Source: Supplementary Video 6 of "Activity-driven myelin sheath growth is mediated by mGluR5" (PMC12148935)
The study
The authors use drugs, mutants, calcium imaging and optogenetic stimulation in living zebrafish larvae to test what the glutamate receptor mGluR5 does in myelination by oligodendrocytes.

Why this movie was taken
It is the vehicle (DMSO) condition in grm5a−/− grm5b−/− double mutants, which carry mutations in both mGluR5 genes; the paper compares it with wild type and with the mGluR5 agonist CHPG. Myelinating oligodendrocytes express membrane-tethered GCaMP7s (mbp:memGCaMP7s; shown in grey, brighter when calcium rises). The dorsal spinal cord was imaged by Airyscan confocal, ten z-planes per time-point at about 1 Hz; larvae were about 3 days old and sodium channels were blocked with tricaine. The file is captioned as output of AQuA2, event-detection software that can false-colour detected events; the first and last frames show no colour overlay. Single panel, 101 frames; no clock, scale bar or labels in the frames seen, and playback timing is not stated.

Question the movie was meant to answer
How does the calcium signal in myelin behave over time in a vehicle-treated mutant, and where?

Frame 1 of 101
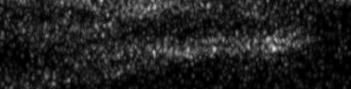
Myelinating oligodendrocytes in the dorsal spinal cord of this roughly 3-day-old larva are at the age when they wrap axons with sheaths, long membrane tubes joined to the cell body by thin processes. In other zebrafish work, sheaths show local calcium transients lasting seconds or longer, whose pattern predicts whether a sheath lengthens or retracts (reviewed in PMC10767123). mGluR5 is one possible trigger: glutamate activates it, Gq and phospholipase C make IP3, and the endoplasmic reticulum releases calcium. Here both mGluR5 genes carry mutations, tricaine blocks sodium-channel-dependent axon firing, and the larva received only DMSO. The recording therefore asks what myelin calcium activity remains with this pathway disrupted, spikes suppressed and no agonist added.

The oligodendrocyte membrane appears to be near rest. Membrane-tethered GCaMP7s gives a weak, grainy signal along an elongated band, probably one sheath or several neighbouring sheaths running with the axons. Other labelled membrane lies around it: a somewhat brighter strip runs alongside at a distance, and fainter strips run past the band's dimmer end. One short stretch toward the band's other end is brighter. That could be a local calcium rise, but overlapping membrane or more indicator would look the same in a single frame. Many isolated specks are probably detector noise, so only a change that persists and stays on the membrane would count as a calcium event.

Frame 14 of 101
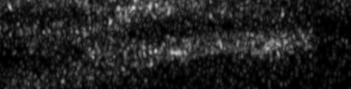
The myelin membrane stays near its resting calcium level over these 13 frames, about 13 s if each frame is one time-point at the roughly 1 Hz acquisition rate. No memGCaMP7s rise builds, holds and decays, and none spreads along the sheath band. The brighter stretch near one end remains in place throughout with only small fluctuations. This makes a brief calcium transient less likely there and favours more membrane or indicator, although steadily raised local calcium is still possible.

A small patch midway along the band is bright now, but similar spots flickered nearby earlier and were gone a few frames later, so it cannot yet be called a microdomain event. The neighbouring strip of labelled membrane flickers in the same way.

This quiet is compatible with little glutamate- or spike-driven calcium entry or release, but it does not show that losing mGluR5 causes it. In other zebrafish work, individual sheaths are often silent for minutes between transients, so a short lull is expected anyway.

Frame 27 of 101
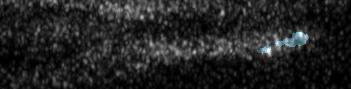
The myelin membrane now produces a local calcium rise, confined to the stretch near one end of the band. A small focus on the inner side of this stretch is marked by about frame 16, and a second appears at the far tip by frame 18. The tip focus then grows and extends back toward the first, leaving only a narrow gap. The overlay shows what the software assigned to an event, but memGCaMP7s also brightens beneath it, especially at the tip. The build-up takes roughly 10 s at 1 Hz, slow for a spike-driven signal, and two foci argue against a single wave. The rest of the band stays at rest, and the midway patch has faded like noise.

The earlier quiet was thus a lull. If the mutations abolish mGluR5 function, this rise needs neither mGluR5 nor sodium spikes. Other Gq-coupled receptors, spontaneous store or mitochondrial release, or calcium-channel entry could drive it; the movie cannot distinguish them.

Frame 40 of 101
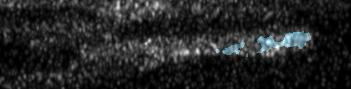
The myelin membrane sustains its calcium rise, and the rise already reaches well beyond the marked end of the sheath band. The tip domain stays active and enlarges only slightly, while the inner focus widens across the band by about frame 36 and nearly or fully joins it through a narrow neck. By then a third, separate domain has appeared farther inward, and it grows through frame 40. Beyond these domains nothing is marked, yet over frames 28–40 memGCaMP7s in the far part of the band is about 20–30% above its level in frames 1–14, as large a relative rise as at the tip. My frame 27 picture of a rise confined to one end no longer holds.

The tip has now been active for over 20 s at 1 Hz, so calcium release or entry is probably still offsetting pumping. The inward order of the marks suggests slow, patchy spread, perhaps with diffusing calcium or IP3 triggering successive release sites. The weak rise farther along suggests instead a broad, low entry or release on which stronger sites stand out, so the marks may partly show which membrane crosses the detection threshold first. The joining of the first two foci weakens my earlier argument against a single wave. The other strips stay level, so the response remains within this band.

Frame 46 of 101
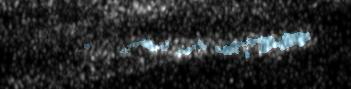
The myelin membrane now shows strong calcium domains along most of the sheath band, and their recruitment speeds up. New domains appear midway at frames 42–43, and one farther inward grows in both directions from a small focus within about 3 s at 1 Hz. Meanwhile the third domain joins the tip stretch, which remains active. At the end opposite the tip, memGCaMP7s is about 40% above its early level although little there is marked, so the low rise I noted by frame 40 is strengthening.

The distant focus is marked before the intervening membrane fills, and a gap remains, so a single front diffusing from the tip is unlikely to explain this step. Because calcium was already slightly raised along the band, several sites probably crossed a release threshold almost together, as calcium-induced release from primed stores could produce. A shared depolarization opening calcium channels, or separate neighbouring sheaths, is also possible. The other strips stay level, which argues against a tissue-wide trigger or movement. If the mutations are null, extensive myelin calcium signalling persists without mGluR5.

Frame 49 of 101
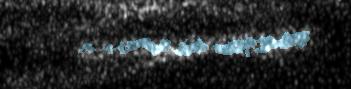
The myelin membrane carries the marked calcium rise along nearly the whole visible sheath band within about 3 s at 1 Hz. The midway domains broaden and almost meet. Farther from the first-active tip, a speck present at frame 46 grows into a patch, and another domain appears between it and the midway stretch at frame 48, then enlarges to nearly bridge them. memGCaMP7s looks brightest midway, but that stretch was already bright at rest and has gained only about 20%. The dimmer membrane at the end opposite the tip has gained about twice that or more, so the larger relative calcium rise is there.

Again the more distant site is marked before the membrane between, which favours several release or entry sites strengthening in quick succession over a smooth diffusing front, though weak calcium is already present in the gaps. The tip stretch stays active without clear decay, so early and late sites now overlap. One narrow gap beside it persists while both flanks fill; it could be a boundary between two sheaths, indicator-poor membrane or a detection border. The other strips stay level, keeping the response within this band.

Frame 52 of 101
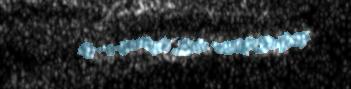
The myelin membrane shifts from recruiting new sites to filling in those already active, so the calcium rise is nearing its full extent. The domain farthest from the first-active tip swells from a ragged patch into a rounded one within about 2 s at 1 Hz, and a thin bridge links it on and off to the next domain. In the tip stretch, the notch between the two original halves shrinks to a pinhole while memGCaMP7s stays high, which suggests release or entry still matches pumping more than 30 s after the rise began there.

Neither end advances beyond the visible band, probably because the sheath ends there, though it could also leave the imaged planes. Two narrow gaps still divide the band; the one beside the tip stretch has thinned but remains unmarked, so a sheath boundary and a detection border both stay possible. The bright membrane on the far side of the midway junction dims by the next frame and then varies, so my reading of a sustained peak there was too strong.

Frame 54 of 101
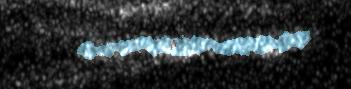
The myelin membrane now carries a marked calcium rise along the entire visible sheath band, and calcium is still climbing overall: memGCaMP7s averaged along the band is about a third above its early level, up from about a quarter at frames 50–52. The gap beside the tip stretch is bridged at frame 53 and becomes a broad neck by frame 54. The midway junction closes from one edge, leaving a small hole, while the thin link to the farthest domain thickens. The largest relative gain is at that farthest end, about 80%.

In the neck beside the tip stretch, memGCaMP7s had already been roughly 20% above rest for many seconds and does not step up as the gap closes. The closure there therefore mainly shows the event's outline joining across membrane that was already active, not calcium flowing in from both sides. It weakens my suggestion that this gap was a sheath boundary and favours one continuous sheath, although closely abutting sheaths could still blur together. The rise does not lengthen past either end, and there is no clear decay about 38 s after the first mark.

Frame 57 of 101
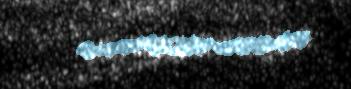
The myelin membrane reaches the peak of its calcium rise about 41 s after the first mark, at 1 Hz. Across frames 55–57 memGCaMP7s averaged along the band is more than 40% above its early level, midway membrane has gained about half, and the last-recruited end has roughly doubled. The midway edge flares most at frames 55–56 and then eases. Membrane at both ends stays active without advancing, while the marked area only widens a little and the tiny midway hole persists. The neck beside the tip stretch also widens, which keeps one continuous sheath the simpler reading.

The last-recruited end still looks dimmer than midway, but that reflects its weak resting signal; relative to rest it has gained more. Release or entry there is probably strong, unless a dim indicator background exaggerates the ratio.

A second membrane now begins to respond. A faint neighbouring strip that runs beside the last-recruited end and on past it brightens from about frame 56, reaching roughly 20% above its steady early level by frame 57. It is not marked as an event, and the change is only just beyond its flicker, so it needs to persist to count.

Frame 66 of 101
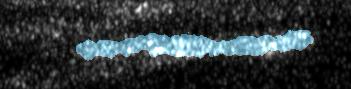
The myelin membrane holds its calcium plateau for about another 9 s at 1 Hz, and a neighbouring membrane joins with a calcium rise of its own. Along the main band memGCaMP7s stays near 40% above its early level, with the last-recruited end still up by nearly 90%. Both ends are essentially fixed, the midway hole closes by frame 63 and stays closed, and the neck beside the tip stretch is wider than at frame 57, which favours one sheath over two abutting ones. Brightness shifts between the midway edge and the tip stretch from frame to frame, so I would not call any of this recovery.

The strip beside and beyond the last-recruited end brightens steadily to about 50% above its earlier level by frame 66. The brighter strip farther off stays level and the band does not move, so a focus change is unlikely and a slow calcium rise in a second sheath is the better reading. It starts about when the main event is completed along the band. The first event could have triggered it, through a shared cell or released signal, or both sheaths could follow a common input. The part of the strip beyond the band brightens at least as early as the part beside it, so simple spread from the point of contact is not supported.

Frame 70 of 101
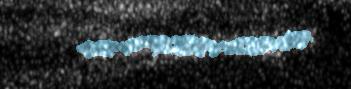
The myelin membrane still holds its calcium plateau, about 54 s after the first mark at 1 Hz, though the marked event begins to thin. At frames 69–70 the link to the last-recruited end is slightly narrower than at frame 66, and pinholes open midway and then within the tip stretch. memGCaMP7s beneath these changes hardly alters: the band as a whole remains about a third above its early level, the neck beside the tip stretch keeps its rise, and the last-recruited end is still up by about 80%. The thinning may be the first sign that pumping and store refilling are catching up at the weakest membrane, but border noise would look the same.

The inner part of the tip stretch is closest to rest, only about 10% above its early level, partly because it was already bright before the event. The midway edge brightens at frame 68 and dims at frame 70, which is flicker of the kind seen throughout.

The neighbouring strip goes on rising slowly, to about 55–60% above its earlier level. A persistent, one-directional change of this kind in membrane that carries no mark shows that the marked event is not the only calcium activity in the field.

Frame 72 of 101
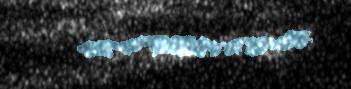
The myelin membrane begins to lose its marked calcium event at several narrow places, about 56 s after the first mark at 1 Hz, while most of its raised calcium remains. In the tip stretch the pinhole widens into a cleft that nearly cuts across the band, a notch narrows the membrane between it and midway, and the link to the last-recruited end thins further. These losses persist from the previous frames, so they are probably the start of a real decline near the detection threshold. memGCaMP7s at the link and in the last-recruited end is still well above its early level, however, so calcium there has fallen only slightly.

The midway pinhole closes and the midway edge brightens over frames 71–72, to about 30% above rest. That is within its range during the plateau and less than half of its flare at frame 55, so it is better read as fluctuation than as renewed release. The midway pinhole was therefore not evidence of early decay.

The neighbouring strip keeps climbing, to about 70% above its earlier level. Its rise continues as the main event starts to break up, so the two membranes are not in step.

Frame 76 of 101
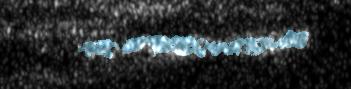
The myelin membrane starts to lose its continuous marked event, about 60 s after the first mark at 1 Hz, as the last-recruited end separates from the rest of the band. Its link narrows at frame 73, is barely a contact at frame 74, and is a gap at frames 75–76. Calcium in the gap has not returned to rest: memGCaMP7s there is still probably about half above its early level, and the last-recruited end itself remains about 75% above. This membrane is dim at rest, so it probably drops below detection early although it carries one of the largest relative rises. Breakup of the event here therefore does not show that release or entry was weakest at this end.

The cleft in the tip stretch has largely refilled by frame 76, so calcium there is hovering near threshold, while the membrane between tip and midway narrows. Averaged along the band, memGCaMP7s is still about a third above rest, so the decline is only beginning. The midway edge dims at frame 75 and brightens again at frame 76, within its usual fluctuation.

The neighbouring strip is now roughly 80% above its earlier level and still unmarked. Two membranes are thus active together, the second rising as the first begins to fade.

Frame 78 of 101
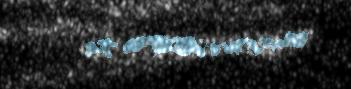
The marked calcium event continues to break into separate domains, about 62 s after its first mark at 1 Hz, while calcium in the myelin membrane declines only gradually. The last-recruited end stays cut off across a wider gap, and by frame 78 a cleft nearly divides it. Its memGCaMP7s has eased but is still roughly 60% above rest, so it is falling toward the detection threshold rather than returning to baseline. A hole opens beside the midway stretch at frame 77, and by frame 78 only a small island of marked membrane remains between two breaks. The recovery I noted in the tip stretch at frame 76 was brief.

Midway stays the broadest marked domain. Its edge is bright, but most of that was present before the event; the rise there is now only about 15%, while the membrane on the opposite side of the midway stretch is up by more. A richer supply of membrane or indicator thus explains the bright edge better than unusually strong release. The tip itself remains active, and both outer ends draw in slightly.

The neighbouring strip has nearly doubled its earlier signal, so its own calcium is still raised while pumping and store refilling begin to win along the main band.

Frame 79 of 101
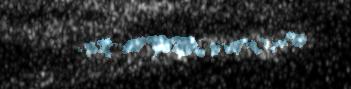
The myelin membrane now loses its marked event in the tip stretch as well, about 63 s after the first mark at 1 Hz. Within one frame this stretch thins along both edges and splits near the earlier cleft, leaving a narrow, ragged strip leading to the tip, which is still active. The local decline I called premature at frame 76 was therefore probably real but interrupted. A bright memGCaMP7s spot persists inside the new break; this stretch was bright before the event, so the spot need not mean raised calcium, and one frame of loss could partly be border noise.

The small island beside the midway stretch and the cut-off last-recruited end also shrink, while midway stays broad. Loss at several separate sites within about a second is what a slow decline along the whole sheath would give once calcium everywhere is near the detection threshold. Averaged along the band, memGCaMP7s is still about a quarter above rest, which supports gradual clearance by pumping and store refilling rather than sudden shut-off. The neighbouring strip remains strongly raised.

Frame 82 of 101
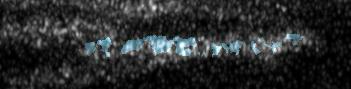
The myelin membrane clears calcium at the tip and loses part of its marked event midway, about 66 s after the first mark at 1 Hz. The tip, active longest, shrinks from a rounded patch to a thin, dim strip over three frames, and memGCaMP7s there falls to within about 5% of its early level. Pumping and store refilling probably now outpace release or entry at the site that was among the first to rise.

Midway, pinholes appear at frame 81 in the part nearest the tip and merge into a cleft by frame 82, when the small tail of marked membrane leading tipward is lost. Calcium there is nevertheless still 25–30% above rest, so this stretch is eroding at its weakest places rather than failing.

The last-recruited end barely changes and keeps a rise of about two thirds. Recovery is thus further advanced at the tip than at the opposite end, roughly the order in which strong activity appeared, although local differences blur any front. The neighbouring strip stands at about twice its earlier signal. Its rise, which began near frame 56, has lasted over 25 s without being marked, so calcium activity is not confined to the main band.

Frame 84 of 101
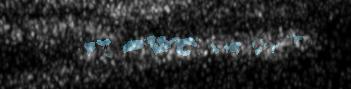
The myelin membrane continues to clear calcium along most of the sheath band, about 68 s after the first mark at 1 Hz, leaving smaller, separate domains. The tip thickens briefly at frame 83 and then collapses to a small remnant by frame 84. The rest of the tip stretch breaks into small islands, while the membrane between them still shows a pale memGCaMP7s signal. It is now only about 7% above its early level, so this is mostly membrane or indicator that was bright before the event.

Midway stays the largest marked region, but clefts notch it and its rise has fallen to roughly 20% from almost 30% two frames earlier, so release or entry there is losing ground to pumping. The inner half of the last-recruited end loses its lower part and is now a thin strip. Even so, memGCaMP7s at that end is still about half above rest, because its dim resting signal makes a large relative rise hard to detect.

The neighbouring strip stays at nearly twice its earlier signal, without a mark. The main band is recovering while this second membrane is near its peak, which suggests separate control of calcium in the two.

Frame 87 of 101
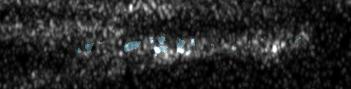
The marked calcium event is close to ending, about 71 s after its first mark at 1 Hz, and the tip half of the myelin band is nearly back at rest. The tip stretch loses its islands over frames 85–86 and keeps only a faint trace at the tip by frame 87, and the patches between it and midway are gone too. memGCaMP7s in this half is within about 10% of its early level, so pumping and store refilling have largely cleared it. A bright spot in the tip stretch outside any mark fits membrane that was bright before the event.

Midway breaks into separate foci, still about 20% above rest, while the compact domain beside it, toward the last-recruited end, changes least. The midway edge is close to its early level at frames 85–86 and brightens only at frame 87, as two intense spots. One frame of brightening is probably fluctuation, though small sites could still be releasing calcium. The last-recruited end has almost lost its marks but remains nearly 50% above rest.

The neighbouring strip reaches its maximum, about twice its earlier signal, around these frames. It therefore peaks roughly 30 s after the main band did.

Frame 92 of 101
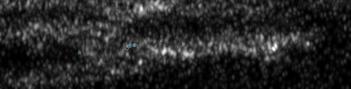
The marked calcium event has almost ended, about 76 s after its first mark at 1 Hz, but the myelin membrane has recovered only in its tip half. The tip's last trace goes by frame 89, the last-recruited end dwindles to a speck by frame 91, and the midway foci, after briefly rejoining at frame 88, are gone by frame 92. Only a small remnant of the compact domain beside midway is still marked.

memGCaMP7s in the tip stretch is at its early level, midway it is still up by about 20%, and toward the last-recruited end by about 40–50%. Calcium thus outlasts the marks and clears roughly from the first-active tip toward the end recruited last. Pumping may be weaker there, or release or entry may have lasted longer; the dim resting signal hides this rise from detection. The intense spots along the midway edge persist to frame 89 and then weaken, so they could be residual calcium or fluctuation in indicator-rich membrane. Moderate brightness in the tip stretch resembles the pre-event pattern.

The neighbouring strip begins to ease from its peak but is still 80% or more above its earlier level.

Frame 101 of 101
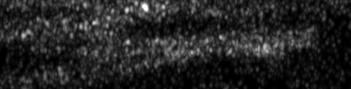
The myelin membrane loses its last mark, beside the midway stretch, after frame 93, but calcium recovery is still incomplete at frame 101. The marked event lasted about 77 s at 1 Hz, with some 38 s of patchy recruitment, a plateau of roughly 15–20 s and about 20 s of fragmentation. In the main band memGCaMP7s midway comes down to within about 10% of its early level by frames 98–101, and the tip stretch is at rest. The last-recruited end, still nearly 50% above rest at frames 93–97, remains about 25% above at the close. Residual calcium there outlasts the marks, and clearance finishes last where strong activity arrived last.

The neighbouring strip is declining slowly but still about 70% above its earlier level, so its unmarked rise has lasted over 40 s and has not ended. The band keeps its position and extent, so nothing suggests the sheath moved or retracted.

If the mutations are null, these membranes can still generate and slowly clear calcium rises without mGluR5 or sodium spikes. Two rises in one field cannot show whether such activity is rarer, smaller or slower than in wild type, nor how CHPG would alter it.

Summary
Oligodendrocyte sheaths set their calcium by balancing entry and store release against pumping and store refilling. Here, one sheath band, probably a single sheath, produced a long calcium rise, and a neighbouring strip of membrane followed with a slower one. All times assume one frame per second; percentages are relative to early signal, measured in the unmarked recording of the same field.

The membrane was quiet until about frame 16, when foci were marked near one end. From about frame 28 the far part of the band was also up by 20–30%, unmarked. At frames 42–49 marked domains appeared midway and farther along, and the event was continuous by frame 54. Signal averaged along the band peaked near frames 55–57, over 40% above rest, with the largest relative gain, about twofold, at the last-recruited end. It declined slowly while the marks broke up: that end separated by frames 75–76, the tip stretch fragmented from frame 79, and the last mark was gone after frame 93, about 77 s after the first. The tip half recovered first; the last-recruited end was still about 25% up at frames 98–101. The neighbouring strip, beside and beyond that end, rose from about frame 56, doubled by frames 82–88 and was still about 70% up at the end, never marked. The band did not visibly move or retract.

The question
The movie answers this partly. In this vehicle-treated mutant, myelin calcium rose along nearly the whole visible band: quiet at frames 1–14, weak and patchy at 16–41, strong domains at 42–54, a plateau to about 70, then gradual decline that was incomplete at 101. A second membrane rose from about 56. Marked edges depend on AQuA2 detection in noisy signal and missed both dim parts of the rise and the second membrane. If the mutations are null and tricaine blocked firing, neither mGluR5 nor sodium spikes is required for such rises. The study's wild-type vehicle example also shows a slow event that starts at one end and stays marked for over a minute, but single examples cannot show whether mGluR5 loss alters frequency, size or speed.

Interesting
1. Weak calcium rose along the band before distant domains were marked, some ahead of the membrane between them (frames 28–49). A broad, low entry or release may prime several sites that then fire in quick succession. I am moderately sure of the weak early rise. Test with faster imaging, ER-calcium sensors, and IP3-receptor or calcium-channel blockers.

2. Marked breakup and true recovery disagree. The last-recruited end lost its marks early yet kept the largest relative rise longest, while the tip returned to rest first (frames 75–101). Pumping may be weaker at the late end, or release longer. I am fairly sure of the order, less so of amplitude, since dim resting signal exaggerates ratios and nearby membrane could add light. Test with a calcium-insensitive membrane marker for ratio imaging, and label ER and mitochondria.

3. The neighbouring strip began to rise about when the main rise peaked, and peaked about 30 s later. It may share a cell or a released signal with the first band, or the timing may be chance. Confidence in the rise is high, because a brighter strip farther off stayed level and the field did not shift; confidence in a causal link is low. Test by sparsely labelling oligodendrocytes while imaging axonal calcium and vesicle release.

